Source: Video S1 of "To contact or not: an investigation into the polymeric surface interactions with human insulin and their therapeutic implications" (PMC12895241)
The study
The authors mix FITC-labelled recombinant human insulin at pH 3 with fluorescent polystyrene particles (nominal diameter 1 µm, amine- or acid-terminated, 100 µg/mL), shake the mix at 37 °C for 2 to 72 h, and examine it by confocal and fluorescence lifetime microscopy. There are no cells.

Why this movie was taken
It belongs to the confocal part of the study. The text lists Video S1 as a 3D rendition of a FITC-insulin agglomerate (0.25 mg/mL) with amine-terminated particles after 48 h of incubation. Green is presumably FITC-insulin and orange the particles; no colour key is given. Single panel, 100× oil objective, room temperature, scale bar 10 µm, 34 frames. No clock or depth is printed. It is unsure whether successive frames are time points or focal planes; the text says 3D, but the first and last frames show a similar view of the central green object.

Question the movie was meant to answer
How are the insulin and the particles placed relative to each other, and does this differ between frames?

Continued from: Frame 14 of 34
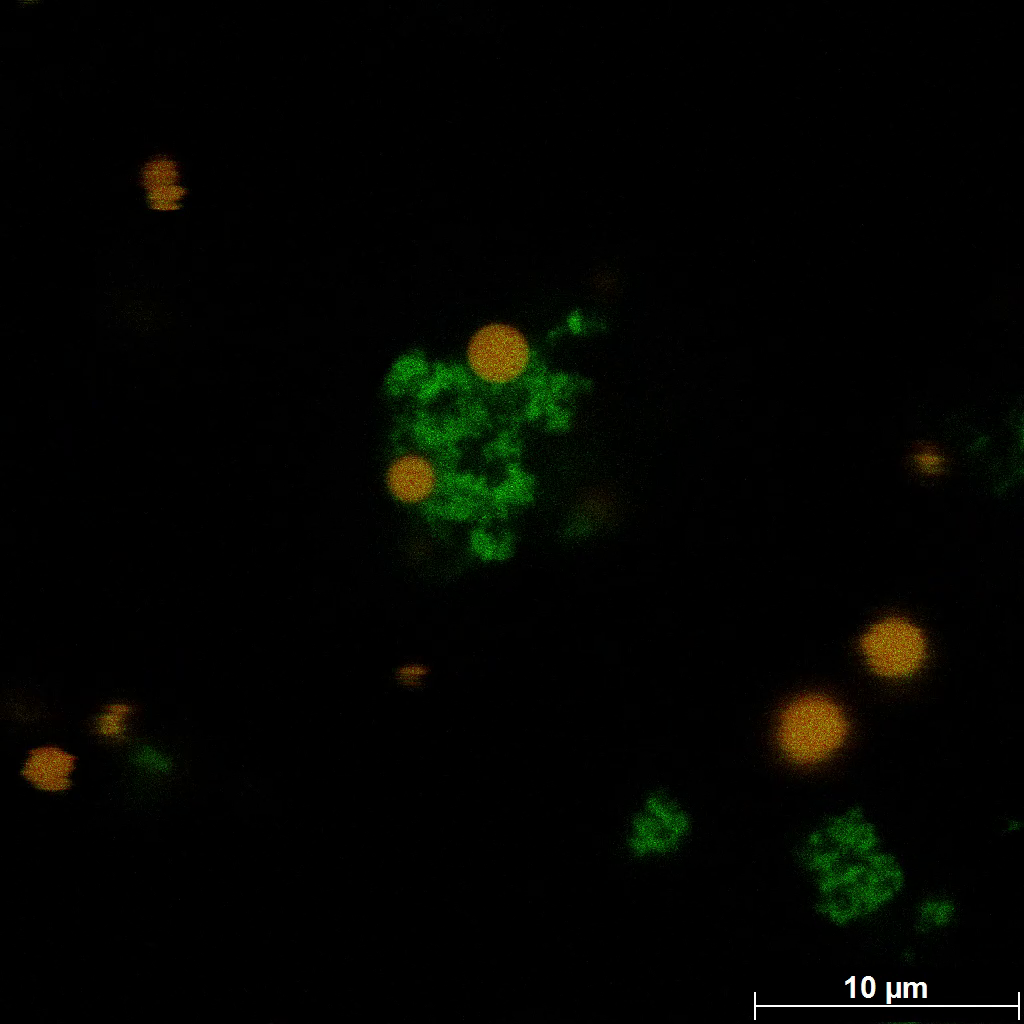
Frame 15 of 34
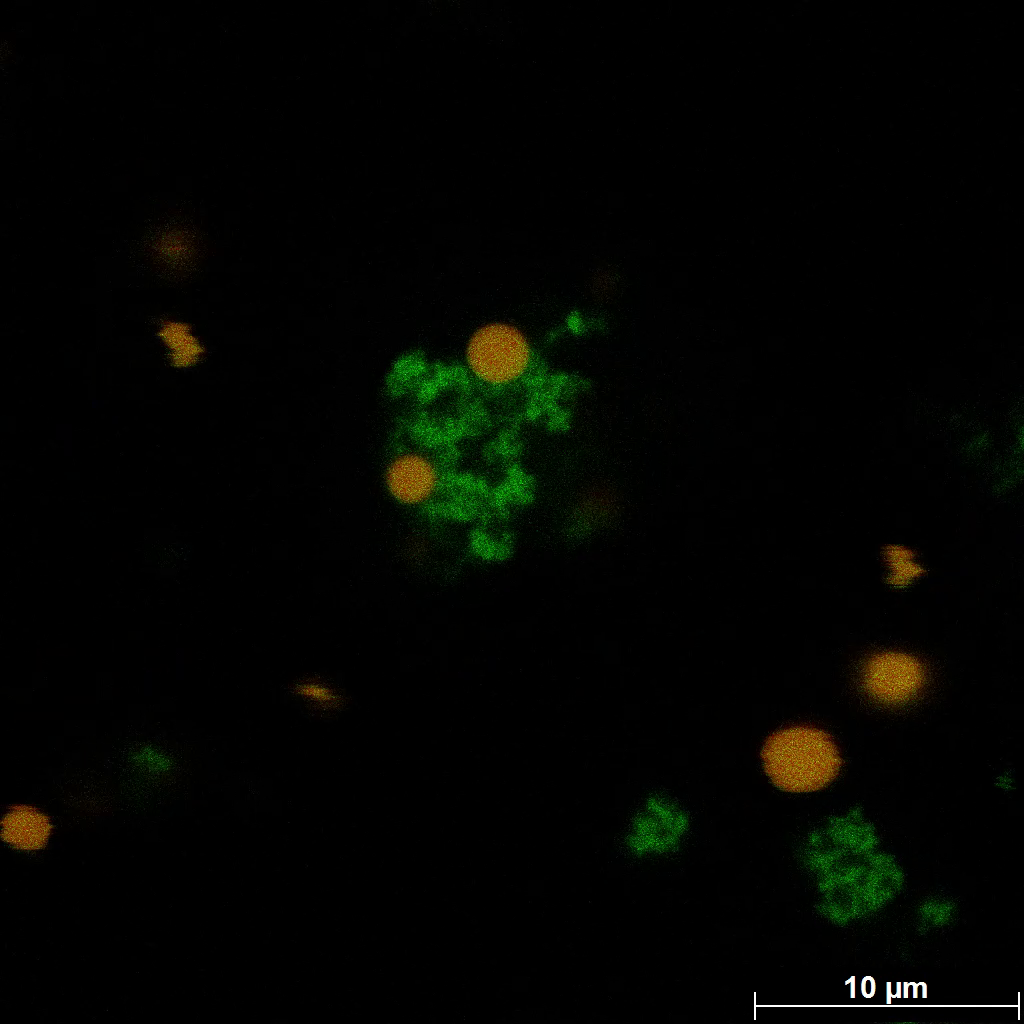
The free particles keep moving while the insulin clumps hold still, but this time many share a heading. Both large spheres shift about 1.2 µm toward the clumps, keeping a gap of about 2 µm between them, and the far-side particle near the dim clump moves about 2.4 µm in a broadly similar direction. A weak shared drift may therefore add to diffusion, or nearby spheres may be coupled through the fluid, so my earlier argument against a current was too firm. The particle below the agglomerate instead travels about 3.6 µm mostly sideways, and the small insulin fragment, if the same one, moves the opposite way.

The leading sphere sharpens as its neighbour blurs, so their depths also change. It comes within about 1.4 µm of the larger clump without contact. The dim clump's small visitor is gone from its margin, again showing no lasting capture, while the large agglomerate retains both marginal particles.

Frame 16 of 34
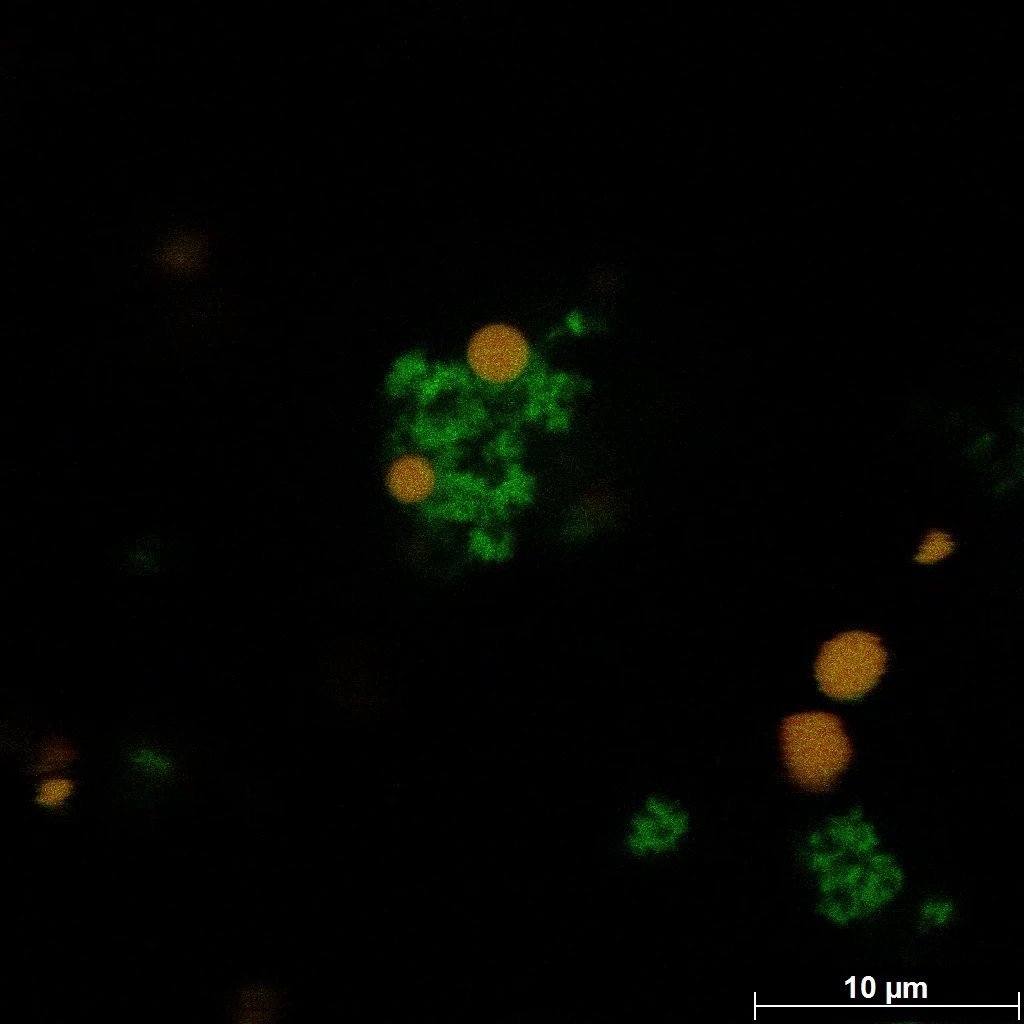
The two large spheres now nearly meet, mainly because one diffuses about 1.7 µm toward the other. The sphere nearer the insulin clumps moves only about 0.6 µm, with a sideways component in the opposite direction. The small particle beyond them also travels the other way, by about 1.4 µm, so the shared drift I suggested gains no support. The spheres' gap falls from about 2 to 0.5–0.7 µm. Electrostatic repulsion should act over only about 10 nm at the acid strength of pH 3, so like charges would not be felt until the spheres were far closer, and one frame cannot show binding. The larger clump remains just over 1 µm away and undeformed.

The arriving sphere comes into focus with an insulin-channel fringe at its lower edge. A slight fixed channel offset could account for some of it, but the neighbouring sphere lacks a comparable one, so adsorbed insulin is possible.

The particle below the large agglomerate and the free insulin fragment have left view, probably by axial diffusion, while the agglomerate and its two marginal particles stay fixed. The bound population remains stable amid free exchange.

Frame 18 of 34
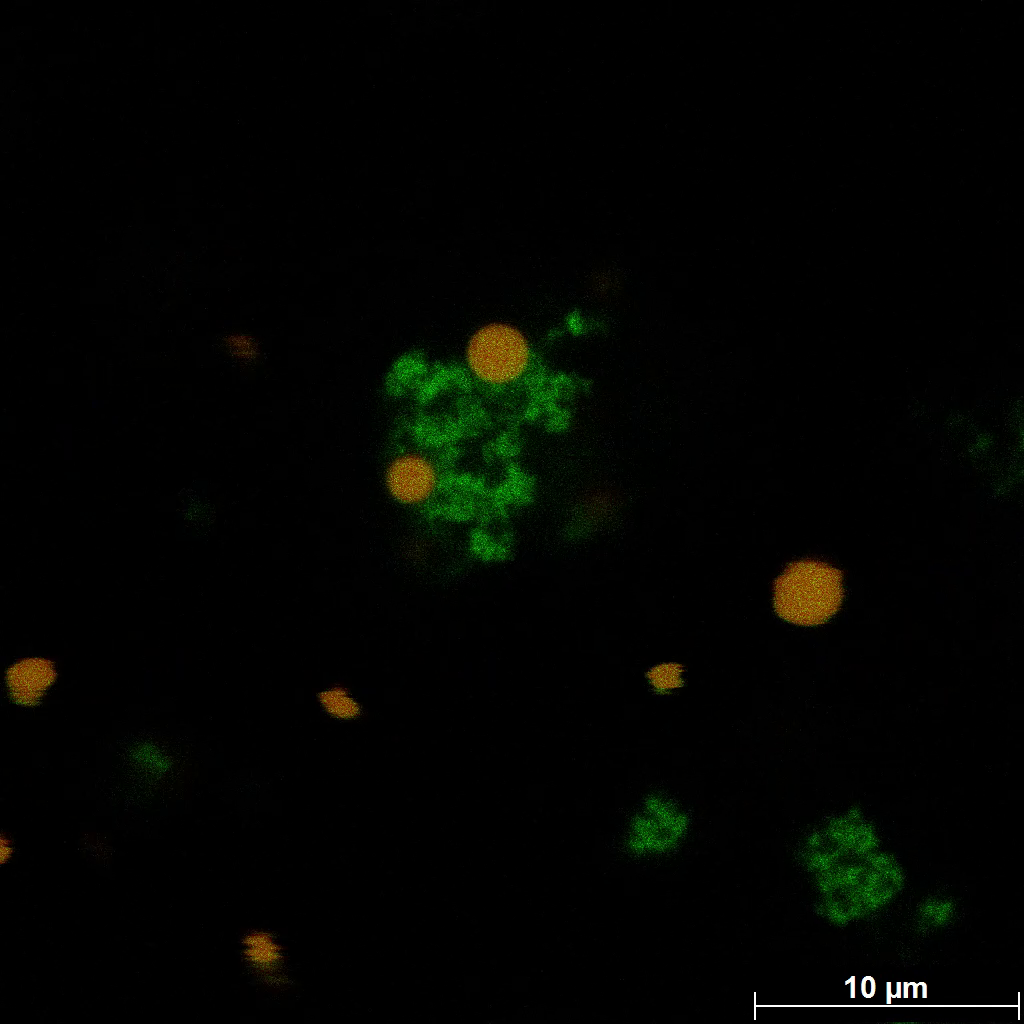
The close approach of the two large spheres ends without a stable pair: one leaves the focal plane within a single frame, and the other moves on alone. The survivor is probably the upper sphere, which shifts about 1.1 µm and then 2.4 µm away from the insulin clumps, although identity is uncertain across the first step. A firmly joined doublet could have tilted out of view but would not have separated so far. Chance diffusion is enough to part them, because the visible gap was much wider than charge repulsion should reach. The larger clump stays undeformed, now about 7 µm from the sphere.

A free insulin fragment drifts nearly 3 µm, brightening and then dimming as it crosses focus with no visible particle attached, so insulin can aggregate or persist without staying on polystyrene. Small particles come and go in this plane, none held by a clump; one that has just entered has a raised share of insulin signal and may carry some insulin. By contrast, both marginal particles keep smooth, round outlines beside unchanged lobes, consistent with rigid attachment or wedging in the large agglomerate.

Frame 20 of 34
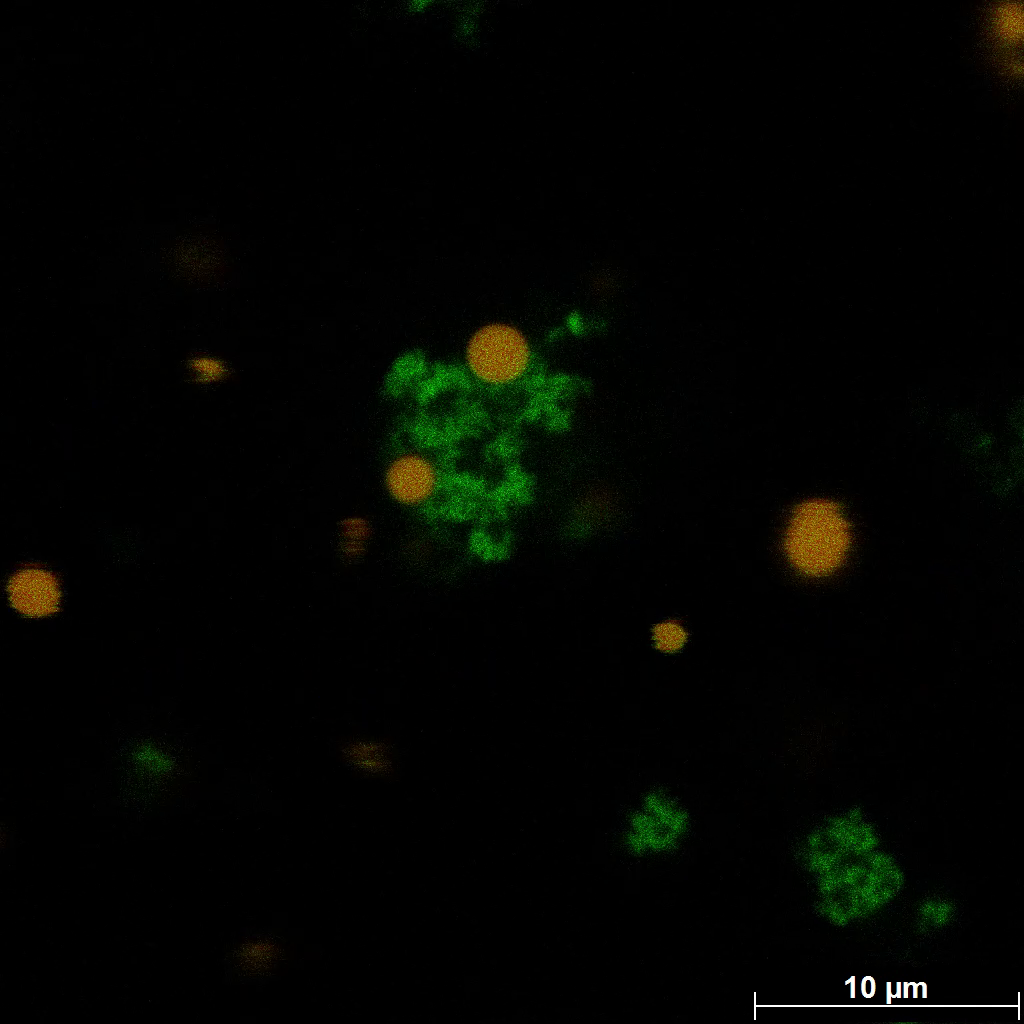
Diffusion carries the surviving large sphere still farther from insulin. It takes two steps of about 1.4 µm on different headings and ends almost 9 µm from the larger clump, which keeps its shape. The sphere blurs and narrows in optical section before refilling, so it also wanders in depth. Its small neighbour moves about 1.6 µm, then barely at all, while another free particle travels the opposite way as it dims, so random motion still explains these paths better than a current. That small neighbour keeps its raised share of insulin signal as it moves, which suggests insulin travelling with it.

Two particles enter near the edge of the field and move together for one step. They could be a loose doublet, or simply neighbours. A faint particle also appears about 1.5 µm from the large agglomerate's lower marginal particle, without contact. A small insulin fragment appears briefly, and a separate insulin mass enters far from any particle.

The agglomerate holds both marginal particles, so the free and bound populations still do not visibly exchange. Surrounding insulin glow would mask a thin fringe on those fixed particles, so they cannot show whether free particles carry an adsorbed layer.

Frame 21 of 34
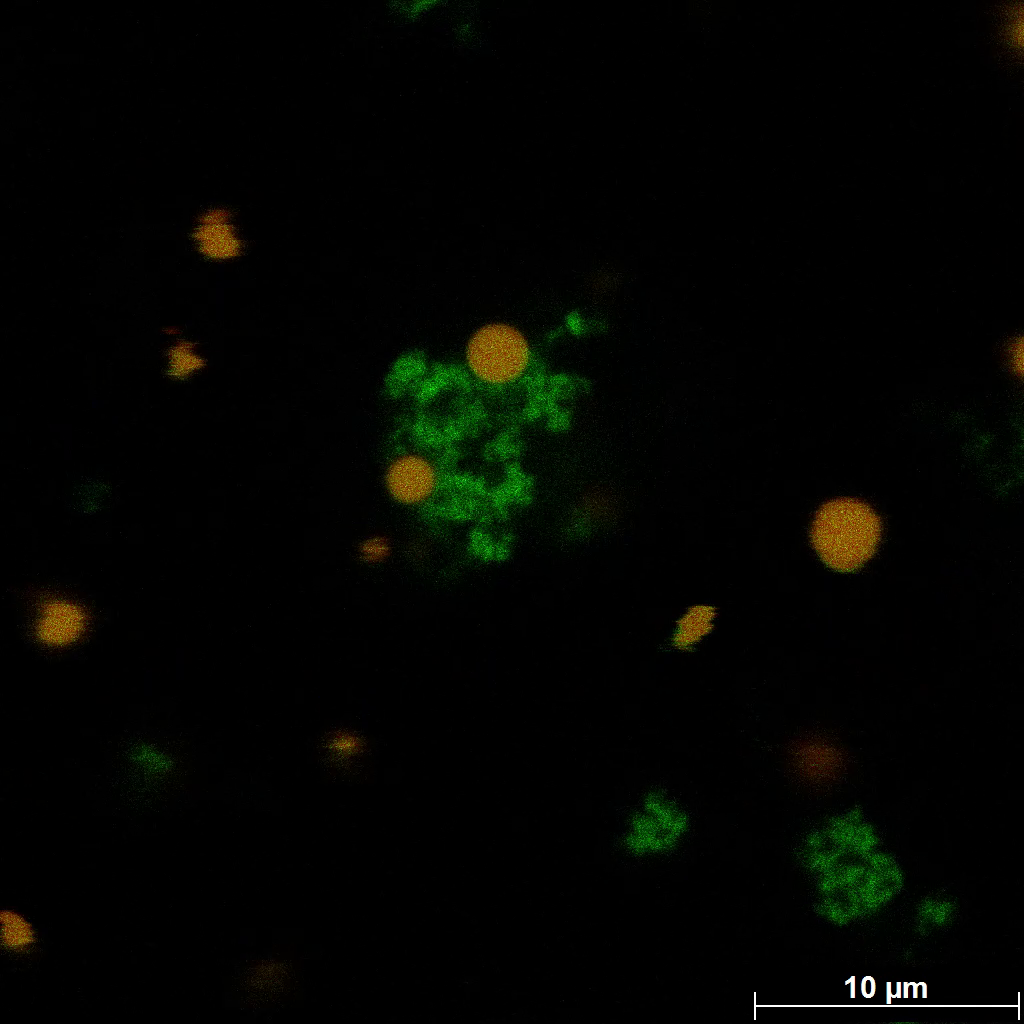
Diffusion continues to shuffle free particles around insulin that does not move. The large sphere travels about 1.1 µm and sharpens as it returns toward focus, while its small neighbour goes about 1 µm on a broadly similar heading. Particles on the far side of the agglomerate move 1–1.5 µm in mixed directions, so a common current remains unlikely.

The faint particle near the agglomerate's lower marginal particle shifts about 0.9 µm yet stays roughly 1.5 µm from it, moving around rather than attaching. A blurred particle rises toward focus near the larger clump. It may be the sphere lost earlier, but its different depth rules out judging contact, and the clump keeps its shape.

The small neighbour is drawn out obliquely, probably by moving during the scan, and its insulin-channel fringe strengthens along the lower flank. Because this particle also keeps a raised insulin share across its body, adsorbed or co-travelling insulin is now the likelier reading, though some of the fringe may be a fixed channel offset. The agglomerate still holds both marginal particles.

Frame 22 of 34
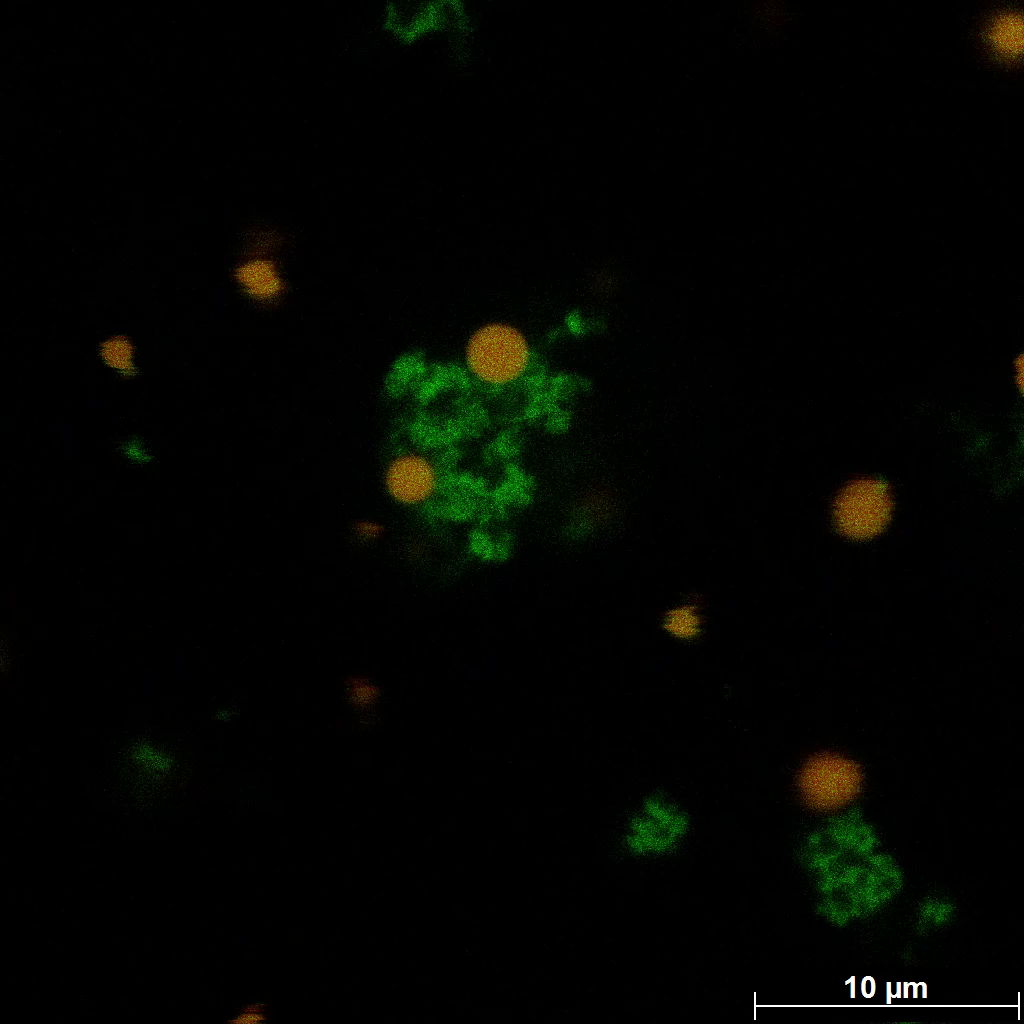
A large particle diffuses up to the larger insulin clump, their closest approach since the spheres separated. It moves about 0.9 µm and brightens toward focus until its soft lower edge meets the clump's upper margin. It is still not fully in focus, so it may overlap at another depth; the clump is undeformed, and one frame cannot show adhesion.

The other large sphere retreats about 1.2 µm, and its section narrows, probably through axial drift. It now carries a compact insulin-channel patch on its upper flank, opposite the side where its fringe was. A fixed channel offset cannot place signal there, so rotating adsorbed insulin or a passing fragment fits better. Its small neighbour is compact again, supporting motion during the earlier scan.

Near the dim clump, an insulin fragment, if the same one, sharpens after moving over 2 µm. A porous insulin mass drifts farther into view without a visible particle, so clumps this size can also be mobile. The agglomerate keeps both marginal particles; the faint one nearby remains over 1 µm from the lower.

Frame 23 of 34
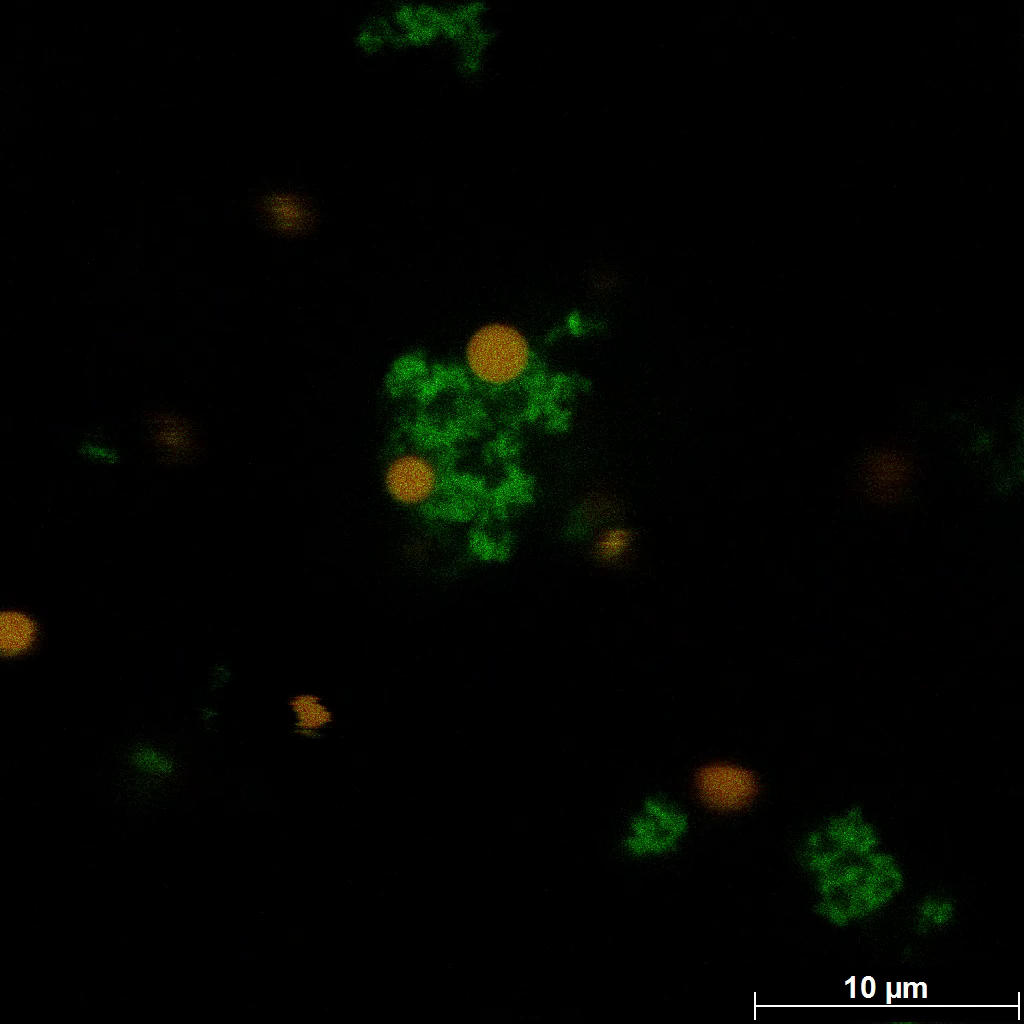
The larger insulin clump does not hold its visitor: the large particle that met its upper margin is gone and the clump keeps its outline, so that contact was weak or only overlap in depth. Probably the same particle, still slightly out of focus, now lies nearly 4 µm away, less than 1 µm from the smaller clump and without visible contact. That step is unusually long for so large a sphere, so a swap or a longer gap between frames is possible.

Other apparent steps also reach 2–4 µm, but on mixed headings, which argues against flow. The other large sphere dims as it leaves focus, so its upper insulin patch cannot be tested. Its small neighbour probably moved beside the stationary blurred particle–insulin pair; attachment cannot be judged.

The mobile insulin mass drifts about 1 µm farther into view, showing a branched body with no visible particle, so polystyrene need not hold such aggregates together. The agglomerate keeps both marginal particles, while the faint one nearby has gone, again unbound.

